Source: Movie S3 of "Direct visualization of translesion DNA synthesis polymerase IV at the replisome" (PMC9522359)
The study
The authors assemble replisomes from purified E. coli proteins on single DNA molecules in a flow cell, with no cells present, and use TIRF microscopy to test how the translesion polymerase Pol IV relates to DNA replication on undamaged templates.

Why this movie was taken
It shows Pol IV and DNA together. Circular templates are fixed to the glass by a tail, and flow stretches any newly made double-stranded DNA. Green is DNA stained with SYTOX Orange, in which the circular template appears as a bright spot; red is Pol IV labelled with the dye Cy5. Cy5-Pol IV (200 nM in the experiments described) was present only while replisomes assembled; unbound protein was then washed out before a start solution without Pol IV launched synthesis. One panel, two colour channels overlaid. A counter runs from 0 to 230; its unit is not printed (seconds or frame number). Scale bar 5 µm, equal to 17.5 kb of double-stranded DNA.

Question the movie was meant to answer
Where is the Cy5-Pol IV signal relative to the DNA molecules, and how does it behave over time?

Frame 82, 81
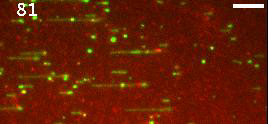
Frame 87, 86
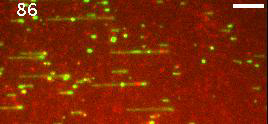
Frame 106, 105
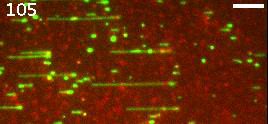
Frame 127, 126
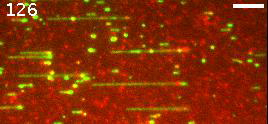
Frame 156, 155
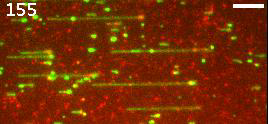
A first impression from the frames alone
Pol IV trails one circle by about 1 µm, then closes the gap and overlaps it. A distinct Cy5 spot follows the bright circle at about 1 µm (3 to 4 kb) from about clock 81 to 118. It then lies closer and overlaps the circle by about 151 to 155, while the tail as a whole gets longer. Protein fixed on finished duplex should fall further behind, and a channel offset should not change. Possible explanations (inference) are Pol IV hopping between lagging-strand clamps, a large lagging-strand loop or gapped stretch between the spot and the circle that later shortens, or the bright spot being coiled duplex and not the circle itself.

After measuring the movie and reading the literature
Pol IV's distance behind one circle changes
On the one replicating DNA molecule that could be traced cleanly, labelled Pol IV trails the bright template circle by about 1 µm and later draws close to it; why the distance changes is not settled.

In the one rolling-circle product that could be traced cleanly (1 of 4 tails examined), Cy5-Pol IV and the template circle travel together but not at a fixed spacing. The gap is about 5 px at frames 70-80, about 7 px (1.1 µm) at 98-125, 4.0 px at 136-145 and about 1.2 px at 153-165, then about 3 px. The observation is confirmed, with the correction that the gap widens as well as closes.

Artefacts do not explain the main part. Over the same period 5 of 8 fixed spots vary by no more than about 1 px, the worst by 2.1 px; the channels were recorded simultaneously; planted gaps survive JPEG coding in order, shrunk if anything. From 7 to 4 px the Cy5 spot brightens, so bleaching is not the cause. The last step to overlap is softer, since the red is dimmer and colour bleed pulls the fit toward zero.

The cause is not settled. Within frames 98-165, a SYTOX-dim stretch behind the circle coincides with the Cy5 spot and fades as the gap closes. Such stretches also appear in 3 of 3 single-molecule movies without Cy5, and unfilled Okazaki gaps are known when no free polymerase is supplied. But the link fails elsewhere. Earlier in this molecule (frames 72-80) the dip was deepest at a gap of only 4.8 px, and the later partial reopening had no dip. In 2 of 2 other molecules with deep dips, Cy5 peaks ahead of the dim minimum. The correlation comes from one molecule with two slow trends. That the dim stretch is single-stranded, or is being filled, is inference.

Coiled duplex may contribute to the final overlap: the tip spot gains about 11 tail-pixels' worth of light by frames 157-163 and loses it when the tip jumps 9 px in one frame. Yet the spot was also heavy at frames 82-95, when the gap was wide, and the gap did not return to 7 px after release. Clamp hopping is untested.

The source paper already reports Pol IV behind the circle centre by 3.0 ± 1.7 px, 0-7 px over 53 molecules, explained by the replisome sitting at the trailing edge of an extended circle. A trailing spot is therefore expected. The paper also says the distance stays constant; this one molecule departs from that. Pol III left on the lagging strand is known, but stays fixed.

Left as new: a changing offset in one molecule of one compressed movie. Raw channels and labelled SSB would be needed to explain it.

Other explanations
1. Plain geometry: replisome on the trailing edge of a flow-extended circle of varying extension (the paper's model), about 0.25. For: paper's distances span 0-7 px; circle length 6.9 ± 1.8 px, up to 12. Against: spot width is steady while the gap goes 7 to 4.
2. Surface sticking or coiling of the end accounting for all of it, about 0.15. For: one-frame jumps of 14 px (frames 96-97) and 9 px (166-167), too fast for synthesis if a frame is about 0.7 s as in Methods (the counter's unit is not printed). Against: spot light is flat (about 16) from 112 to 147 while the gap closes 7 to 4.
3. Pol IV hopping between lagging-strand clamps, or a lagging-strand loop, about 0.1. No test possible.
4. Bleaching or exchange of Cy5 molecules, about 0.1. Against for 7 to 4 px (red brightens); open for the last step.
5. Misregistration, time lag or JPEG colour error, about 0.05: largely excluded.

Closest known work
Nearest: PMC9522359 (source, passages, Fig. 3 and S3 opened): same assay, reports the trailing offset and its spread; what is left as new is a change of offset within one molecule.
PMC6486552 (opened, passages): E. coli rolling circle; SSB travels at the tip, and SSB lies in unfilled Okazaki gaps when polymerase is pre-assembled with none in solution. Differs: no Pol IV; they could not resolve gaps in stained DNA.
PMC5419744 (opened, passages): labelled Pol III at the tip, copies left behind stay as stationary lines; here the spot advances.
PMC5731819 (opened, passages): Pol III and Pol IV exchange on clamp-DNA, on short oligonucleotides.
PMC4041431 (abstract opening only): lagging-strand events alter replisome speed.
A Cell 2017 paper on independent polymerase action, recalled only, could not be opened.

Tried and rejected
Time-lagged red channel: rejected (simultaneous recording; gap persists while the tip stands still, frames 81-87). Registration: 8 fixed spots, worst 2.1 px. Chroma subsampling: simulated at three JPEG qualities; biases toward smaller gaps, cannot make a 7 px gap or a 0.38 dip. Bleaching for 7-to-4: rejected, red brightens. Repeat in A, B, D: edge-to-red distances vary (3-19 px), but beads, missing circles and crossing spots confound them, so none counts as a repeat of the closing; where A and D have deep dips they speak against Pol IV sitting in the dip. In B the edge-to-red distance swings from 4 to 19 px while the dip stays at 0.63-0.83.

